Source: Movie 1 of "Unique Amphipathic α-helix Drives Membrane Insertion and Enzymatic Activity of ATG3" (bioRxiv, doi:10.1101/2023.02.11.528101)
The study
ATG3 is the E2-like enzyme that attaches LC3 to the lipid PE during autophagosome formation. The authors study the amphipathic helix at its N-terminus by putting normal, mutant or chimeric ATG3 into ATG3-knockout mouse embryonic fibroblasts (MEFs), alongside computation and simulation.

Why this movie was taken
It follows normal (wild-type) ATG3 in living, starved ATG3-knockout MEFs. ATG3 carries GFP inserted within the protein (ATG3-inGFP). Halo-tagged ATG5, labelled with SaraFluor 650T ligand, is used as a marker of autophagic membranes. The cells also express mRuby3-LC3, which the caption does not list as shown. Three stacked panels show the same field: red on top, green in the middle, merge at the bottom. The colours are not labelled; red is presumably Halo-ATG5 and green ATG3-inGFP. DeltaVision widefield microscope, 60x objective, 37 °C; images were acquired every 30 s and the file has 41 frames. No clock or scale bar is visible in the frames supplied. Movie 2 has the same caption.

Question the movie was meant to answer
How are ATG3 and ATG5 distributed in starved cells over time, and how do their signals relate to each other?

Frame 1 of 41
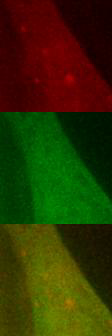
Starved fibroblasts build autophagosomes from cup-shaped membranes called phagophores, and this system follows two parts of the machinery that lipidates LC3 there. ATG7 loads LC3 onto ATG3, and ATG3 transfers it to PE. ATG5, conjugated to ATG12 and bound to ATG16L1, acts as the E3-like complex, directing and stimulating that transfer at the membrane. From other work, ATG5 gathers on growing phagophores and mostly leaves around closure, so a punctum marks a probable assembly site. ATG3's N-terminal amphipathic helix senses loosely packed, highly curved membrane, as at a phagophore rim. Here wild-type ATG3-inGFP replaces the missing enzyme, and the test is whether it visibly concentrates where ATG5 does.

The cell already holds a few ATG5 puncta, one clearly brighter than the rest, above a large diffuse cytosolic pool (taking the panel assignment as presumed). ATG3 fills the cytoplasm almost evenly, with no distinct spot at the brightest ATG5 site, which stays ATG5-dominated in the merge. ATG3 probably visits membranes briefly as an enzyme, so a small bound fraction could be lost in widefield haze from the soluble pool. The adjoining cell region carries less ATG3, probably reflecting lower expression or thinner cytoplasm. One frame cannot show whether these sites are growing or fading.

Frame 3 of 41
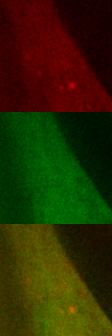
The brightest ATG5 site persists through this minute, as expected for a membrane-bound assembly on a phagophore. In other work WIPI2, which recruits ATG5's complex, stays on such sites for about 6.6 min on average in Torin 1-treated cells (PMC12042476). The site moves little in the first 30 s, then shifts a short way along the cell. Its distance from the cell edge hardly changes, and the ATG3-filled cytoplasm seems to shift the same way by more than half as much, so much of this step is probably shared with the cell or field. The site ends more compact and stands out more strongly. That could mean ATG5 is concentrating there, but a small focus change would do the same, and the ATG3 boundary with the adjoining region has also blurred.

The weaker ATG5 puncta are less stable: they change position or fade between time points, and a faint one now lies beside the bright site. They may be short-lived or mobile assemblies drifting through focus, and 30 s sampling cannot link them reliably.

ATG3 remains diffuse, with no clear spot at the sharpened ATG5 site. Any bound ATG3 there is still too small a fraction, or too transient, to rise above the soluble pool.

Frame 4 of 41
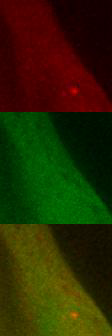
The bright ATG5 assembly persists for another 30 s and seems to be carried along rather than travelling by itself. It moves further along the cell, but the cell margin shifts by a similar amount this time, and the faint ATG5 punctum beside it keeps nearly the same spacing. Cell movement, local cytoplasmic flow or stage drift could each carry them together, so this step is not evidence of transport along microtubules. The shared movement also suggests the companion is the same structure as before, perhaps a second assembly site nearby or part of the same membrane platform. The fainter puncta elsewhere have largely dropped out of view, so they may have dispersed or left focus.

The bright site's ATG5 signal shows no clear gain or loss, so neither recruitment nor release at closure is evident. ATG3 remains diffuse and still forms no distinct spot at this site, which again stays ATG5-dominated in the merge.

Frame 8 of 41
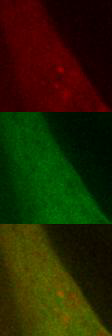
The ATG5 signal is now spread over several assemblies instead of one dominant site. About a minute into this two-minute interval, a bright ATG5 punctum stands out further up the cell, where only a faint one was visible 30 s earlier. The original site and its companion seem to stay near their old positions, but the original becomes dimmer and more diffuse. The roughly kept spacing of that pair favours a second site strengthening over one punctum jumping, though 30 s sampling cannot prove it.

Some ATG5 may be leaving the older site as its phagophore approaches closure while a neighbouring one recruits it. Focus is a serious alternative: most puncta fade together before the upper one brightens again at the end. The cell margin has also shifted, so part of the movement is shared.

ATG3 remains diffuse at both the new and old sites, so ATG5 gathering in this cell is still not matched by visible ATG3 enrichment.

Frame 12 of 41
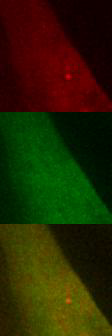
ATG5 is again concentrated mainly at one site, now the upper assembly that emerged around the last interval. This punctum can be followed at every 30 s step and ends more compact and distinct, so it has lasted about three minutes, long enough to fit a membrane-bound phagophore assembly. Its drift toward the cell margin partly follows the margin's own shift, giving no clear sign of directed transport.

The lower sites decline at different rates. The faint middle punctum is lost within the first minute, while the lower one stays visible, broadens, and is nearly gone by the end. ATG5 may be released there as membranes mature. However, broadening before fading also suits a structure sinking out of focus, and uneven depth could let the upper site sharpen meanwhile. Closure therefore cannot be inferred.

ATG3 remains diffuse, without a matching spot even at this persistent site, so sustained ATG5 assembly here does not require a large standing pool of bound ATG3.

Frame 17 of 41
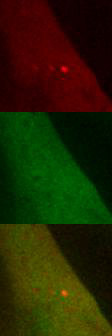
The main ATG5 assembly is still in place and probably still recruiting or retaining ATG5. It has lasted about five and a half minutes, close to the average of about 6.6 min reported for WIPI2, which recruits ATG5's complex, in Torin 1-treated cells (PMC12042476). It is visible at every step and strongest in the last two, so release at closure is not evident, although better focus could also brighten it. The small changes in its outline are too close to the resolution limit to read as membrane expansion. It wobbles back and forth relative to the cell margin without sustained directed travel.

Two faint ATG5 puncta appear on its inner side only at the end; they may be new sites or older ones returning to focus.

ATG3 shows no matching spot even now. The site looks more orange in the merge, but strong ATG5 over cytosolic ATG3 would explain that. Small, shifting ATG3-poor patches are probably organelles excluding the soluble pool, further supporting a mostly cytosolic enzyme.

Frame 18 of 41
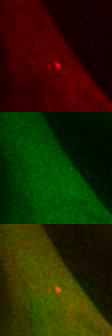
The main ATG5 assembly persists, now for about six minutes, and is carried with the surrounding cytoplasm rather than travelling through it. Its shift over these 30 s is larger than its recent wobble, but the nearby cell margin moves inward by a similar amount and the distance between them hardly changes. Local cell retraction or a shift of the whole field would explain this better than motor-driven transport. The punctum stays compact and bright, so the membrane probably still holds its ATG5, with no sign of release at closure.

Of the two faint inner puncta, the farther one is no longer distinct, while a weak spot lies closer to the main site than before. It could be the nearer punctum approaching or a different one; image compression blurs such small structures.

ATG3 remains diffuse, with no spot at the ATG5 site. The ATG3-poor patches have largely faded, as expected if organelles moved or left focus.

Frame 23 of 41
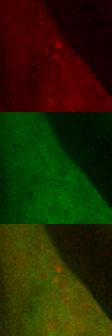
The main ATG5 assembly, about eight and a half minutes old, now travels along the cell and then loses much of its signal, the best candidate so far for ATG5 release from a maturing membrane. For the first 90 s it moves at a fairly steady rate and closes about two thirds of its gap to the margin, so a shift of the whole field cannot explain everything. A faint ATG5 punctum on its inner side seems to move the same way along the cell over those 90 s without nearing the margin. Much of the along-cell travel is therefore probably shared cytoplasmic flow or cell movement, leaving the approach to the margin as the main assembly's own. It then stalls beside the margin. Microtubule transport could account for the approach, and the changing margin shape suggests local cell deformation contributes.

The assembly stays bright while moving and dims over the last two steps. ATG5 leaving near closure would fit, but so would a focus change, and the surrounding ATG5 haze also weakens somewhat. Another faint companion, visible just behind it as it reaches the margin, becomes more distinct at the end, perhaps a second site or membrane carried with it.

ATG3 shows no matching spot before or during the dimming. Small ATG3-poor patches reappear, probably organelles.

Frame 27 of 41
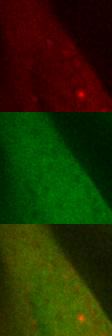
A second ATG5 assembly, deeper along the cell, now dominates, but it probably came into focus rather than forming here. Broad ATG5 haze already lay near this spot at the start. It gathers into a soft disc by one minute, then becomes a compact, bright punctum 30 s later that holds through the last step. A structure recruiting ATG5 would more likely begin small and faint and then brighten, so this one was probably already assembled above or below the focal plane, and its age is unknown.

The older margin site and its companion stay visible for another 30 s, then fade to weak traces as the new site sharpens. That opposite timing favours a change in focal depth or cell height, and weakens my earlier suggestion of ATG5 release near closure, though release remains possible.

ATG3 still forms no clear spot, even at this strong, sharply focused ATG5 site, so focus alone is unlikely to explain its absence. Any bound pool is probably small or transient.

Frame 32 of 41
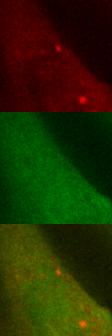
The main ATG5 assembly holds its ATG5 through another two and a half minutes, staying at nearly the same site and giving no sign of release. It dims and broadens twice, early and again at two minutes, and each time becomes compact and bright again 30 s later. Such quick recovery suits passage through focus better than loss and re-recruitment, so brief dimming here is a poor sign of closure.

Several weaker ATG5 puncta surface between it and the upper margin at 90 s, then mostly vanish within 30 s. A brighter one appears beside the upper margin at two minutes, and one lies farther down that margin at the end. If these last two are the same structure, it moved much faster than the nearly stationary main site, so field drift cannot explain it; active transport or local flow could. The upper margin also draws inward while the lower margin bulges outward in that step, so cell deformation probably contributes.

ATG3 fills the bulge as a soluble protein would, and forms no clear spot at either bright ATG5 site.

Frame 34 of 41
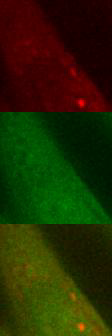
The second ATG5 assembly is travelling along the cell margin toward the main site, the clearest directed movement in this movie. It covers nearly equal distances in both 30 s steps and in the same direction, closing a large part of the gap, while the main site barely shifts. This supports linking it to the punctum in the previous interval and rules out field drift. Microtubule transport would fit, but so would cortical flow, because the margin reshapes too: the lower bulge flattens as the punctum advances.

The moving ATG5 signal dims and stretches slightly by the end, which could be motion, focus loss or some release, whereas the main site softens for one step and then sharpens, still holding its ATG5.

ATG3 forms no spot at either site. ATG3-poor patches return deeper in the cytoplasm, near weak ATG5 signals, but the brighter ATG3 between them is too close to noise to call enrichment.

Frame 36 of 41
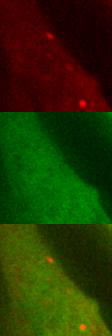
The second ATG5 assembly either reverses course or is replaced, so the run toward the main site in my last note was not sustained delivery there. After 30 s a bright ATG5 punctum, elongated along the margin, lies well back up the cell edge. It then continues the same way in a smaller step. Back-and-forth movement on microtubules, driven by opposing dynein and kinesin, could explain this. However, weak ATG5 signals remain nearer the old position, so the earlier assembly may have dimmed while another came into focus. The 30 s sampling cannot decide between these.

The main site barely moves and stays compact and bright, so its membrane probably still holds ATG5. Drift of the whole field is therefore ruled out. The lower margin pushes out into a new bulge, so local cell deformation may contribute, but its change is smaller than the apparent jump.

ATG3 fills the bulge and forms no spot at either bright ATG5 site, as expected if any bound pool is small or brief.

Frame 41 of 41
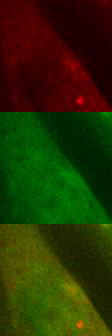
The upper ATG5 assembly stops its run back along the margin after one more 30 s step, then wobbles near the edge for about 90 s and is lost only in the last step. A weak ATG5 spot farther along the margin stays in place beside it throughout, so two structures probably coexist, which weakens my single back-and-forth traveller.

The main assembly, in view for about seven and a half minutes, stays compact until the end, then dims by about a sixth and softens slightly as the upper one vanishes. That joint change favours focus over ATG5 release, so neither shows clear closure.

In that last step the weak spot becomes a broad ATG5 patch, and ATG3 there rises to about a quarter above the neighbouring margin cytoplasm. This is the nearest thing to overlap, but thicker or deforming cytoplasm could raise both signals, and one time point cannot separate these. At the main punctum ATG3 stays diffuse. An ATG3-bright edge, probably a neighbouring cell, has also entered the far side of the gap. Over 20 minutes ATG5 forms discrete, often long-lived sites without visible ATG3 concentration, suggesting that any bound enzyme is sparse or transient, though this does not exclude ATG3 activity there.

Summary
Starved fibroblasts lipidate LC3 on phagophores. ATG3 carries LC3 to the lipid PE, and the ATG12–ATG5–ATG16L1 complex stimulates the transfer at the membrane. Here ATG5 forms a few discrete puncta above a cytosolic pool, while ATG3 stays diffuse. The presumed panel assignment is supported by Movie 5, where the presumed ATG3 panel shows the extra membrane labelling described for the 5W mutant.

One site dominates at 0 min. By 3.5 min ATG5 is spread over several sites, and an upper one that stood out at about 2.5 min becomes the main assembly. It is bright at 8.5 min, moves toward the cell margin from about 9 min, dims by 11 min and is a weak trace from about 12 min. A deeper assembly meanwhile sharpens at about 12.5 min, probably coming into focus, and stays nearly stationary to 20 min. Other ATG5 puncta move along the reshaping margin from about 15 min, but cannot be linked with certainty.

Individual sites thus hold ATG5 for at least 7–9 minutes. Fading often coincided with focus changes, so phagophore closure was never clearly seen.

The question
The movie answers this partly. It shows the distributions well: ATG5 is cytosolic with a few persistent puncta, and ATG3 is almost uniformly cytosolic. At bright, sharp ATG5 sites (frames 18, 32 and 41) ATG3 has no matching spot, and the merge stays ATG5-dominated there. Averaged over the distinct puncta, ATG3 is only about 3% above the local cytosol, while ATG5 is more than doubled. Only a broad ATG5 patch near the margin in frame 41 has clearly raised ATG3, by about a quarter, which thicker cytoplasm could explain.

Stable, strong co-concentration is therefore not supported in this field. It need not hold for every cell: in Movie 2, with the same construct, ATG3 averages about 12% above local cytosol at ATG5 puncta, against nearly 90% for the 5W mutant in Movie 5. The helix mutant in Movie 3 averages about 15%, though noisily, and the authors count no correlation for it, so a small excess alone does not prove helix-dependent binding. Brief or sparse ATG3 binding could be hidden by soluble signal, 30 s sampling and compression. LC3 is not shown, so neither lipidation nor the need for ATG3 is tested.

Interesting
1. ATG5 puncta often have a faint companion, which moves with the main site in frame 4 and trails it in frame 23. These could be neighbouring phagophores on one membrane platform, or parts of one phagophore. Confidence is low to moderate, since compression blurs small structures. Fast z-stacks with an ER or omegasome marker such as DFCP1 would test it.

2. ATG5 assemblies differ in mobility: around frames 32–36 puncta shift along the margin while the deeper site barely moves. Some phagophores may be tethered while others ride microtubules or cortical flow. Confidence is moderate for differing mobility, low for the mechanism. Faster imaging with labelled microtubules and ER, with and without nocodazole, would help.

3. Small ATG3-poor patches come and go (frames 17, 23 and 34), sometimes near weak ATG5 signals. They are probably organelles excluding soluble ATG3, and their closeness to ATG5 may be chance. Confidence is moderate for exclusion, low for association. Mitochondrial and lysosomal markers, with randomised-position controls, would test both.

